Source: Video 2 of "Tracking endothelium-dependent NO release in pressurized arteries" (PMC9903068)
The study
The authors compare two fluorescent nitric oxide (NO) dyes, with and without cells, to see whether they can be used to follow NO in intact, isolated rat mesenteric arteries.

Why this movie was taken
It tests one dye, DAR-4M AM, in an artery from a male Wistar rat, pressurized to 70 mmHg at about 37°C with nifedipine to limit movement. Cyan is DAR-4M T, the fluorescent form made when the dye reacts irreversibly with NO; orange is AF (Alexa Fluor 633 hydrazide), an elastin label also used to check for movement. Panels, top to bottom: merge, DAR-4M T, AF. The drawing on the left shows the imaged part of the wall, with smooth muscle cells (SMCs), endothelial cells (ECs) and holes in the internal elastic lamina (IEL). Each image is a confocal average through 13.5 µm, 351 by 153 µm, every 2 min for 90 min (printed frames 0 to 45). ACh (1 µM, endothelial agonist) is added at frame 15 and SNAP (10 µM, NO donor) at frame 30.

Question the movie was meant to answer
Does the signal from either label change over the recording, and if so when and where?

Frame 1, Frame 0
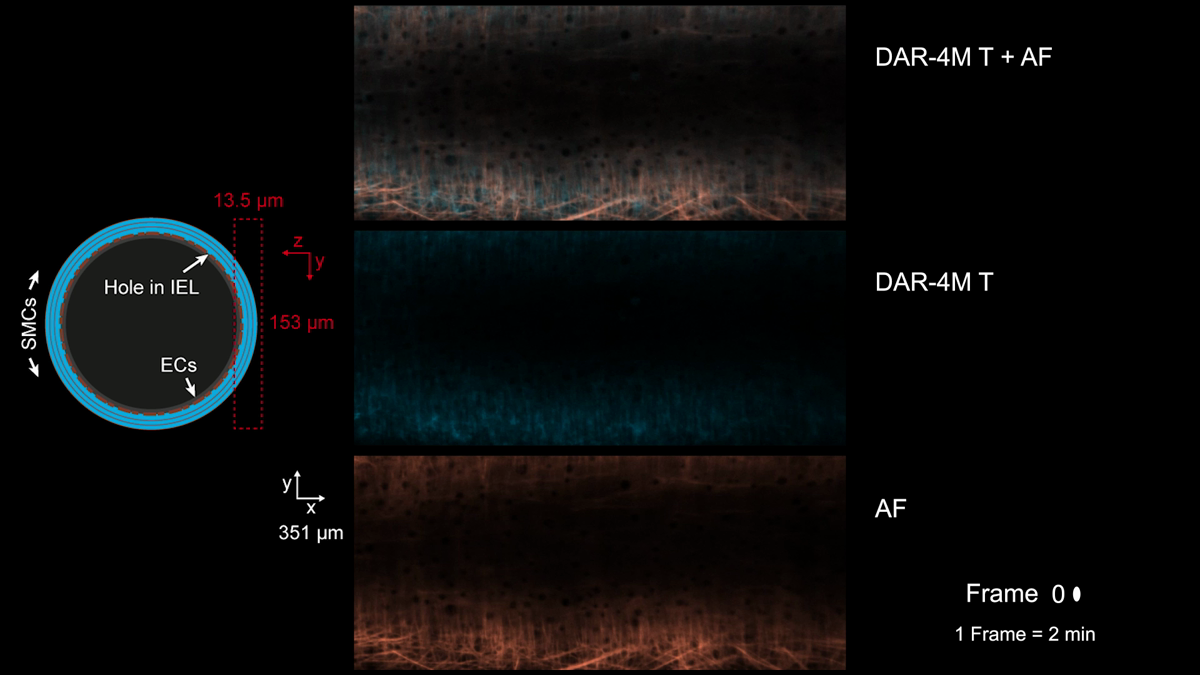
The system is the wall of a resistance artery. Endothelial cells line the lumen, smooth muscle cells wrap around them, and the internal elastic lamina between the two is perforated by holes through which the layers can communicate. In such arteries, ACh normally raises endothelial Ca²⁺ and activates eNOS. The NO produced diffuses into smooth muscle, where it stimulates guanylyl cyclase and promotes relaxation. Nifedipine blocks L-type Ca²⁺ channels here, so the readout is dye chemistry rather than change in diameter. Because DAR-4M T forms irreversibly, its signal should accumulate and not fall when NO does. ACh will test NO made by the endothelium, and SNAP will then supply NO directly.

The artery is now unstimulated. AF outlines the lamina, its holes dark because they lack elastin, and coarse branching elastic fibres, probably in the outer wall. Weak DAR-4M T signal lies in streaks running around the vessel, matching smooth muscle orientation, and is strongest toward one edge. The dark middle probably reflects where this slab cuts the curved wall, passing into the lumen, so it does not show an absence of NO. The starting signal could include basal NO, NO-independent dye oxidation, residual dye fluorescence or autofluorescence; one frame cannot separate them.

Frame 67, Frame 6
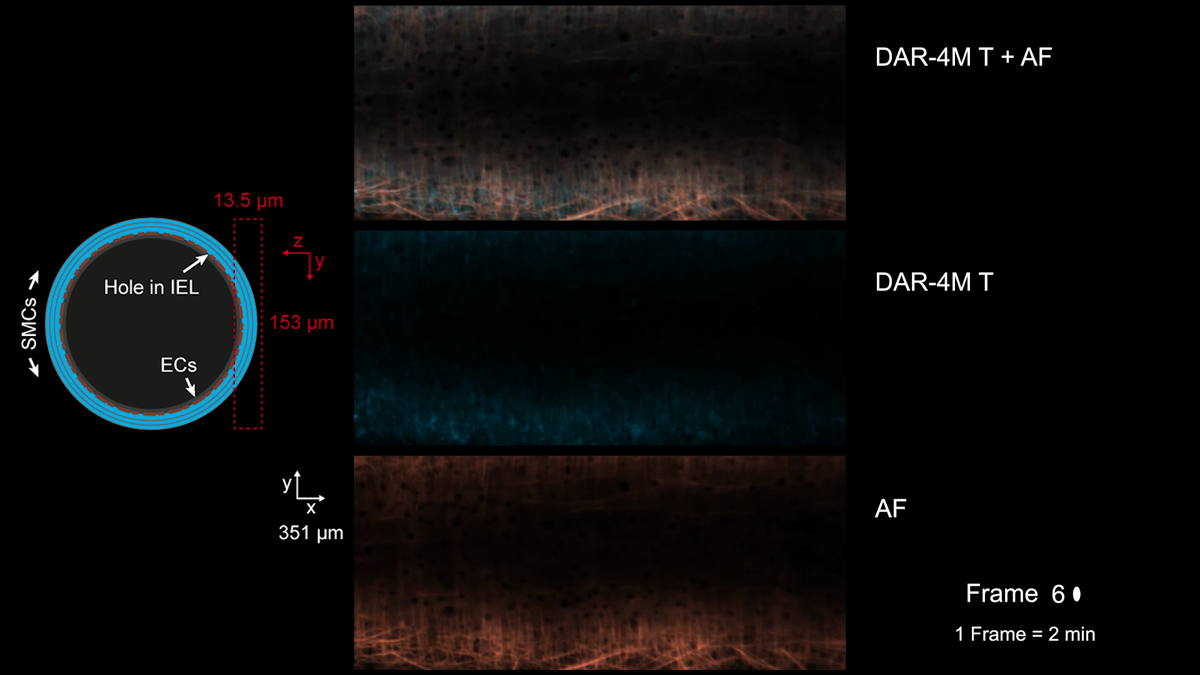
The unstimulated artery shows no sign of building up DAR-4M T over these 12 minutes. Its smooth muscle layer instead loses about 15% of its signal: diffuse fluorescence fades gradually, and the small brighter spots stay in place but fade by nearly the same proportion. Falling NO cannot undo the dye reaction, so the earlier expectation that the signal should not fall applies to the chemistry, not to the fluorescence measured. Dye leaking or being pumped out of cells, or photobleaching, could lower it, and a small shift of the curved wall through the slab could contribute. The spots may be dye held in organelles, but this label cannot identify them, and their parallel fade does not suggest that they hold product better than the rest of the muscle.

AF holds its overall pattern and loses only about 5%, with the same lamina holes and elastic fibres recognisable and little movement, so large contraction or dilation is unlikely. Any basal NO-driven dye conversion is too slow to outpace the loss. ACh has not yet been added, so this drift is the baseline for judging later responses.

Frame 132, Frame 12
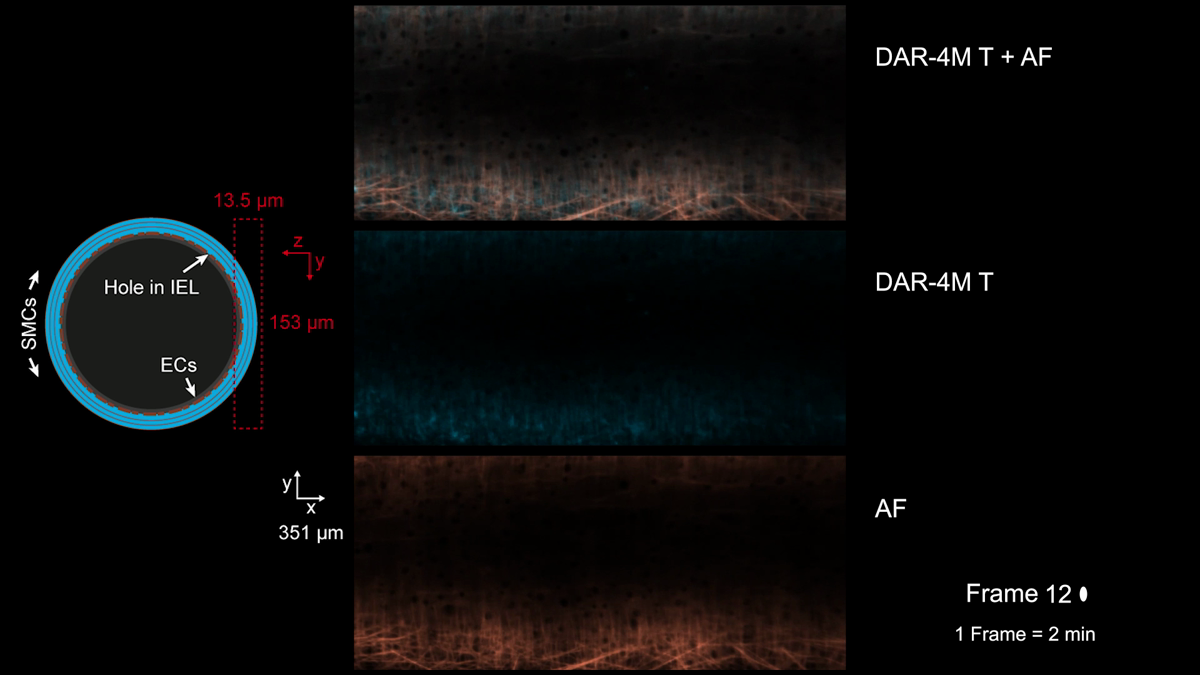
The artery, still unstimulated, stops losing DAR-4M T. The earlier decline reaches its lowest point near frame 8, about 16 minutes in, and the signal is then almost flat through frame 12. Smooth muscle keeps its streaked and spotted signal near the edge of the imaged wall, with the same bright spots recognisable, at nearly the brightness it had at frame 6.

AF behaves differently: it keeps fading, by about 14% over this interval and most strongly toward the dark middle, while its holes and the elastic fibres stay in nearly the same places. Because elastin should not turn over in minutes, bleaching of AF or a slight drift of the curved wall relative to the slab probably explains that fade. As DAR-4M T no longer follows it, slow dye conversion, by basal NO or by NO-independent chemistry, may now be balancing leakage and bleaching; fast early washout of loosely held dye would also fit. The result cannot separate these. ACh, due at frame 15, must therefore produce a rise against a baseline that is no longer falling.

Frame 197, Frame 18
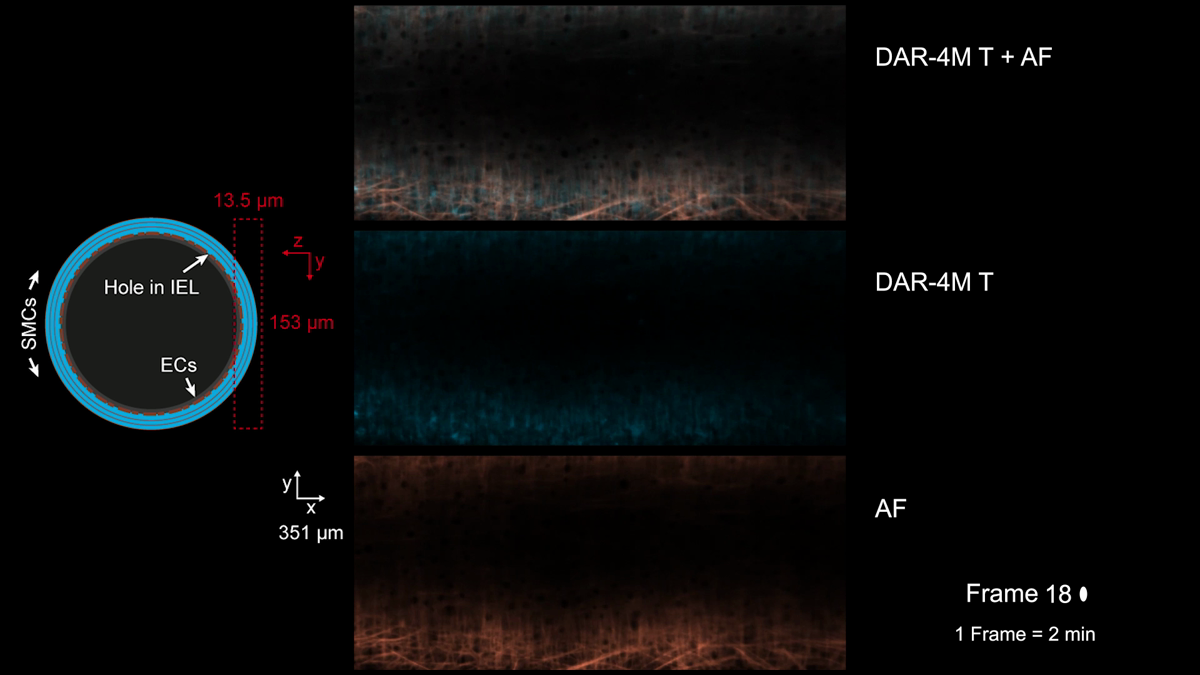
The artery shows no distinct DAR-4M T response six minutes after ACh was added at frame 15. Smooth muscle does brighten slightly across this interval, by under 10% at the brighter edge and somewhat more at the other, but the rise was already under way before ACh and keeps the same slow pace after it. No new signal appears along the lamina or around its holes, where NO from the endothelium would first reach the muscle. AF fades slightly and its holes and fibres move by no more than about 2 µm, so movement is unlikely to be hiding a large rise.

In other arteries, ACh raises endothelial Ca²⁺ within seconds and relaxes muscle within minutes, so a delay in eNOS activation is an unlikely explanation. This does not show that NO is absent: nifedipine removes tone as a check on endothelial function. In isolated vascular smooth muscle cells, cGMP responds to sub-nanomolar NO [PMC3395022], whereas dyes of this diamine type react with an oxidation product of NO, N₂O₃ [PMC8148321], which forms very slowly at such levels. Probably any conversion is too small to see above the drift already present. A slower build-up remains possible.

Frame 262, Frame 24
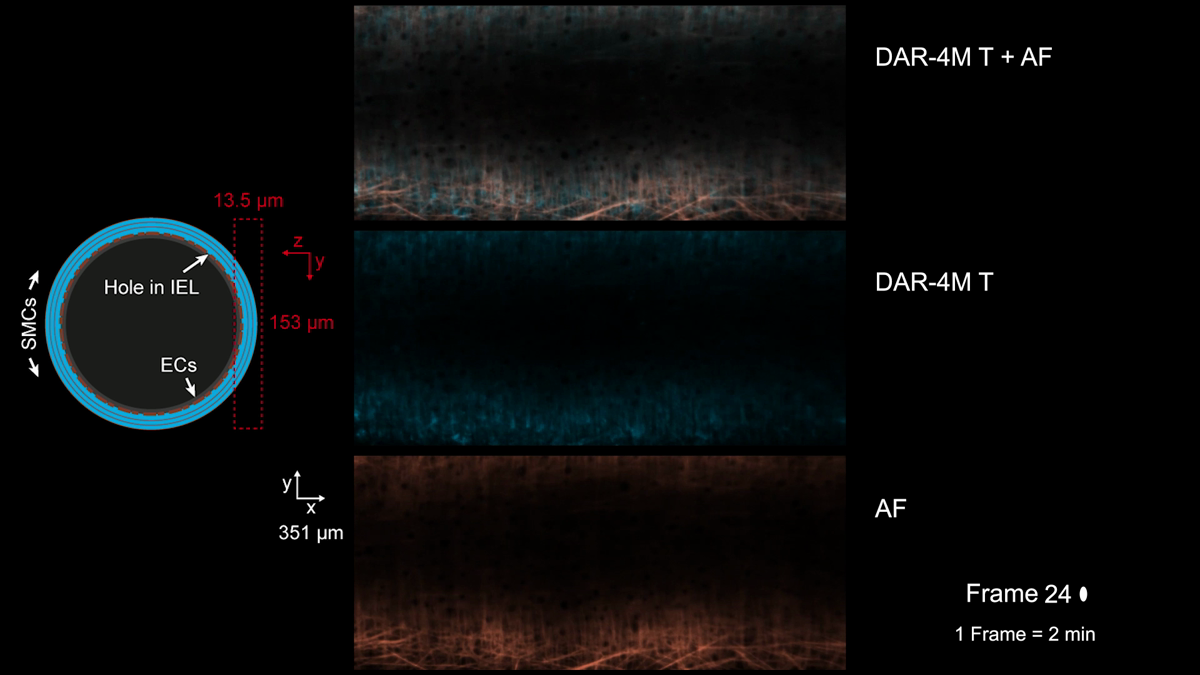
The artery is now accumulating DAR-4M T faster. The slow rise that preceded ACh continues unchanged at first, then steepens from about frame 21 or 22, some 12 to 14 minutes after ACh; by frame 24 the signal is about a quarter higher than at frame 18. Smooth muscle streaks and spots brighten at both edges of the imaged wall, proportionally more at the dimmer one. AF shows little matching gain across the interval, and the lamina holes and elastic fibres stay within about 2 to 3 µm, so a large movement of the wall is unlikely. The fibres do look a little sharper, though, and AF recovers slightly from a dip at frame 22, so a small focus change could contribute.

This slightly favours the slow build-up left open earlier. Endothelial NO may diffuse into smooth muscle, where a small fraction of loaded dye is converted irreversibly, so the signal adds up the exposure. Accumulation alone should change the slope soon after ACh, however, so the delay is not explained by it. The gain is spread through the muscle rather than concentrated around lamina holes, as expected for a small molecule that crosses membranes freely. With no time-matched or eNOS-blocked artery here, slow NO-independent oxidation remains possible.

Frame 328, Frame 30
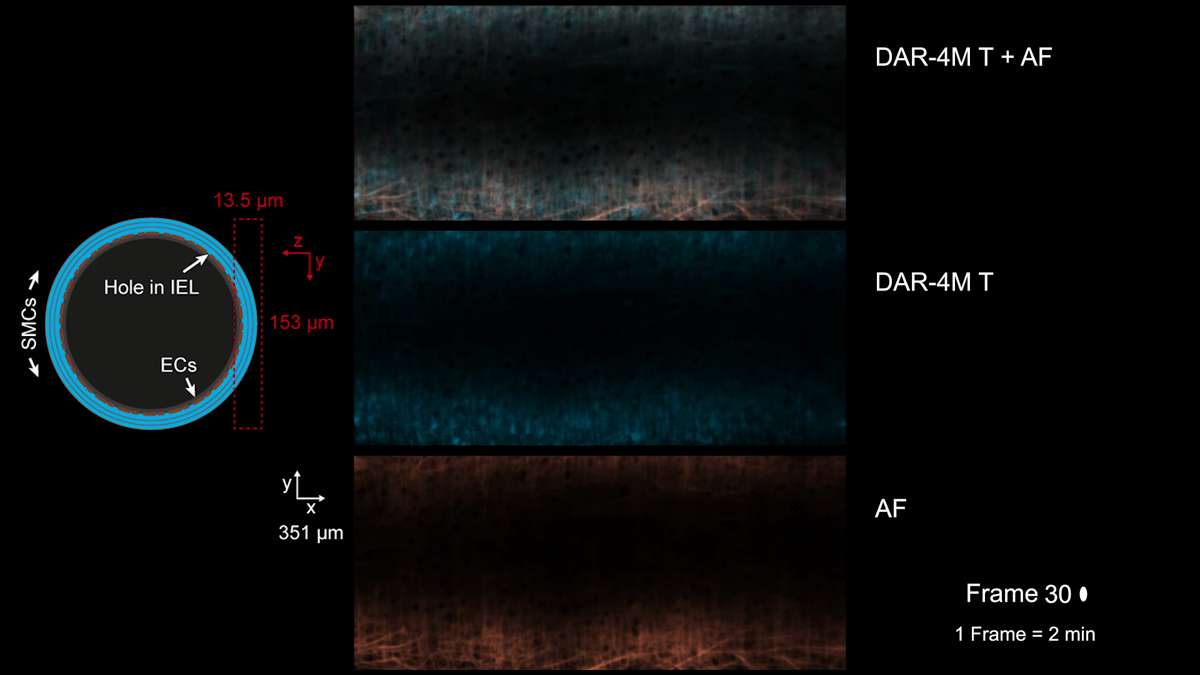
The artery continues to gain DAR-4M T through 30 minutes of ACh, by about 30% over these 12 minutes. The rise is gradual and diffuse at both edges of the imaged wall and reaches inward over the lamina, so smooth muscle brightens between its spots and the spots stand out less. AF does not rise with it and falls slightly. The wall as a whole slides about 3 to 4 µm across its axis by frame 30, with both edges moving together, and the fibres blur a little; this is displacement rather than a change in diameter, and a loss of sharpness would not raise the signal, so movement or focus is a weaker explanation for the gain.

Slow conversion of dye through the muscle cytosol, fed by endothelial NO, would fit. However, the rise has no sharp onset at ACh, so NO-independent chemistry fits as well; diamine dyes can also react with dehydroascorbic acid and methylglyoxal [PMC8148321]. Lamina holes also appear dark in the DAR-4M T signal, so part of it probably comes from the lamina, as elastin autofluorescence or bound dye. SNAP is only now being added, so this gain cannot be credited to it.

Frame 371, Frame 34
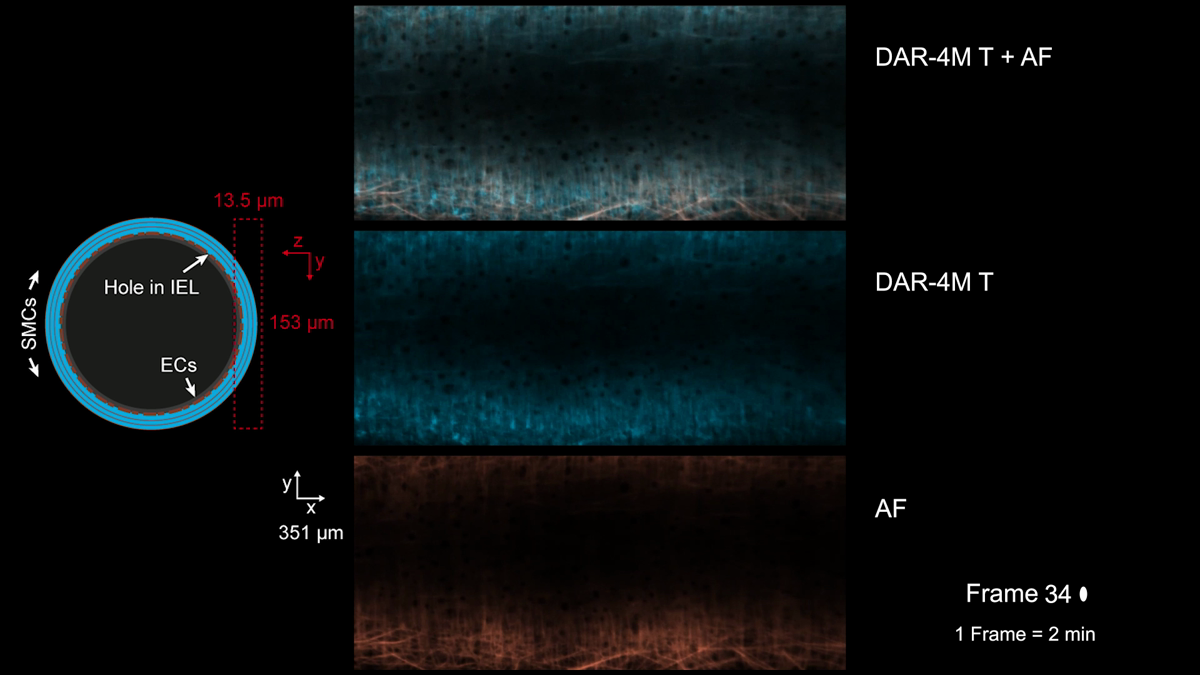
The artery is now converting dye clearly faster than before, as expected once SNAP supplies NO without needing the endothelium. DAR-4M T starts to rise by frame 31 and keeps climbing through frame 34, gaining about 70% in 8 minutes, more than over the whole preceding ACh period. AF hardly changes and the wall returns by only about 3 µm, so movement is an unlikely cause.

SNAP breaks down gradually to release NO, and the irreversible product adds up, which fits a ramp rather than a jump. Higher NO should also disproportionately speed formation of the oxidised species that react with the dye.

Smooth muscle streaks and spots brighten at both edges of the imaged wall, so unreacted dye was still available there. The dim middle roughly doubles as well, so the gain already extends over the lamina. Its holes become easier to see because the sheet around them brightens, but they are no darker relative to that sheet than before, and fine axial lines that AF also shows come up with it. Dye held in or near the lamina therefore probably contributes. This confirms NO-sensitive dye, but does not prove that the slower rise during ACh came from endothelial NO.

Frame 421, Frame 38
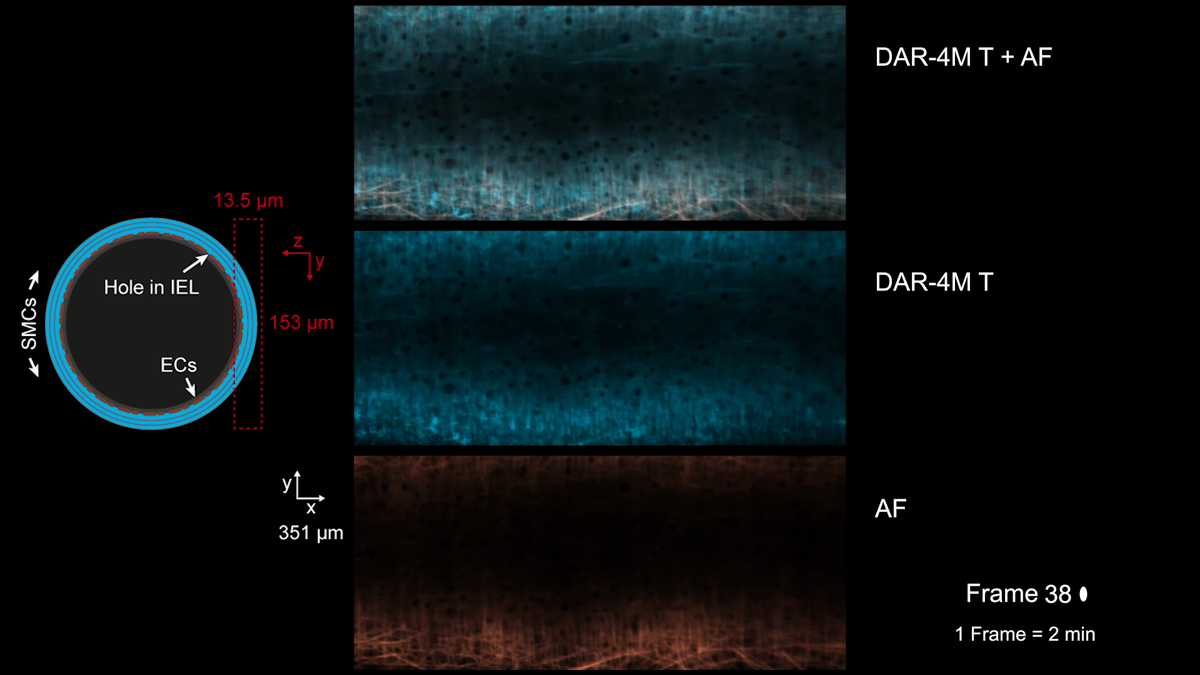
The artery keeps converting dye under SNAP. DAR-4M T climbs at the fast pace to frame 36, then more slowly to frame 38, a gain of about a third over the interval. The slowing could mean less NO release or less reactive dye, but two frames cannot separate that from measurement variation, and it is not a plateau.

The spread over the lamina seen earlier continues. Smooth muscle streaks and spots brighten at both edges of the imaged wall by about a fifth to a third, and the dim middle, where the slab meets the lamina, gains proportionally more, about 60%. The sheet and its holes brighten together, with the holes still about 30% dimmer, strengthening the idea that the lamina carries fluorescent product. Product may form in cells and then leak out and bind elastin, or dye already in the lamina may react there.

The fine lines along the vessel axis, already present earlier, brighten with the sheet. They coincide with lines in AF, so they are probably ridges of the lamina or elastic fibres rather than endothelial borders. AF shows no matching gain, so bleed-through or movement is unlikely to explain the rise.

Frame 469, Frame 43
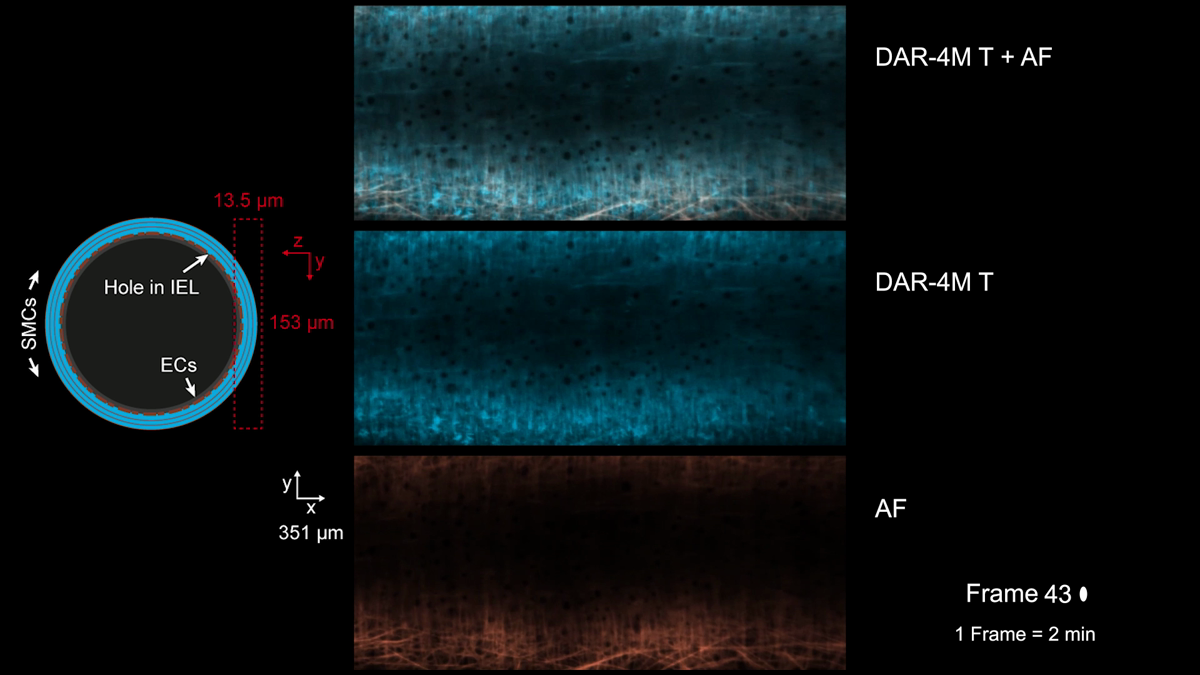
The artery is still converting dye 26 minutes after SNAP was added, so neither the NO supply nor the unreacted dye appears to be used up. DAR-4M T rises by about a quarter from frame 38 to 43, more slowly than in the first minutes of SNAP. In smooth muscle at both edges of the imaged wall, streaks and the established bright spots intensify together by about a fifth. Product is therefore probably still forming in the muscle and staying there long enough to outweigh leakage or bleaching.

The dim middle keeps brightening too, by more than a third, so it gains proportionally more than muscle even though it remains the darkest part; the broader spread over the lamina continues. The lamina holes stay about 30% dimmer than the sheet around them, and the axial lines brighten with the sheet without gaining contrast, as expected if both belong to the lamina.

AF keeps the same pattern and rises only about 6%. A small focus or position change may therefore contribute, but it would not readily explain the sustained gain in muscle and lamina.

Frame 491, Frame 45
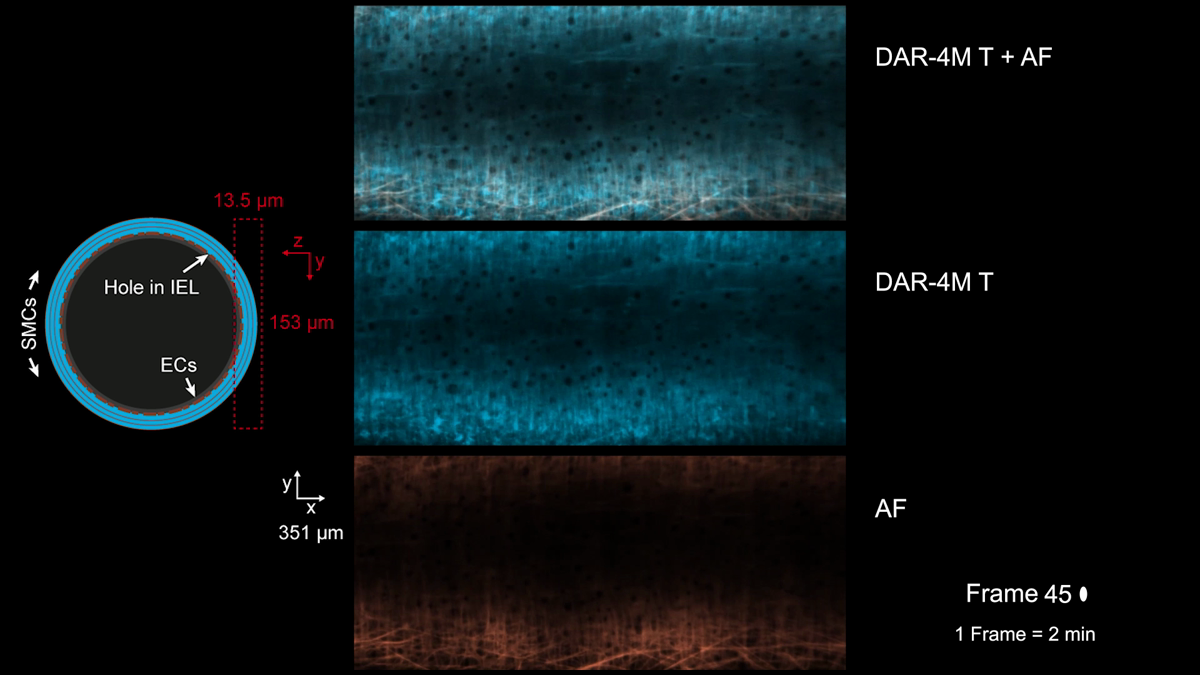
The artery ends the recording still gaining DAR-4M T. Over these last 4 minutes the signal rises by about 15%, with no sign of levelling off: smooth muscle brightens by about 9% at the brighter edge and 17% at the other, and the dim middle by about 20%. Most of this comes in the final step, when AF also brightens by about 5% and the wall slides by a micrometre or two, so part of that last jump is probably a shift of the wall in the slab rather than new product. The remainder continues the rise under SNAP, as expected if irreversible formation still exceeds leakage and bleaching.

AF keeps its fibres and holes recognisable. Across the recording, then, DAR-4M T drifted down to about 16 minutes, turned slowly upward before ACh, steepened only 12 to 14 minutes after it, and rose strongly after SNAP, in smooth muscle and over the lamina. The dye in this artery therefore reports donor NO convincingly, whereas the endothelial contribution remains unproven without eNOS-blocked or time-matched controls.

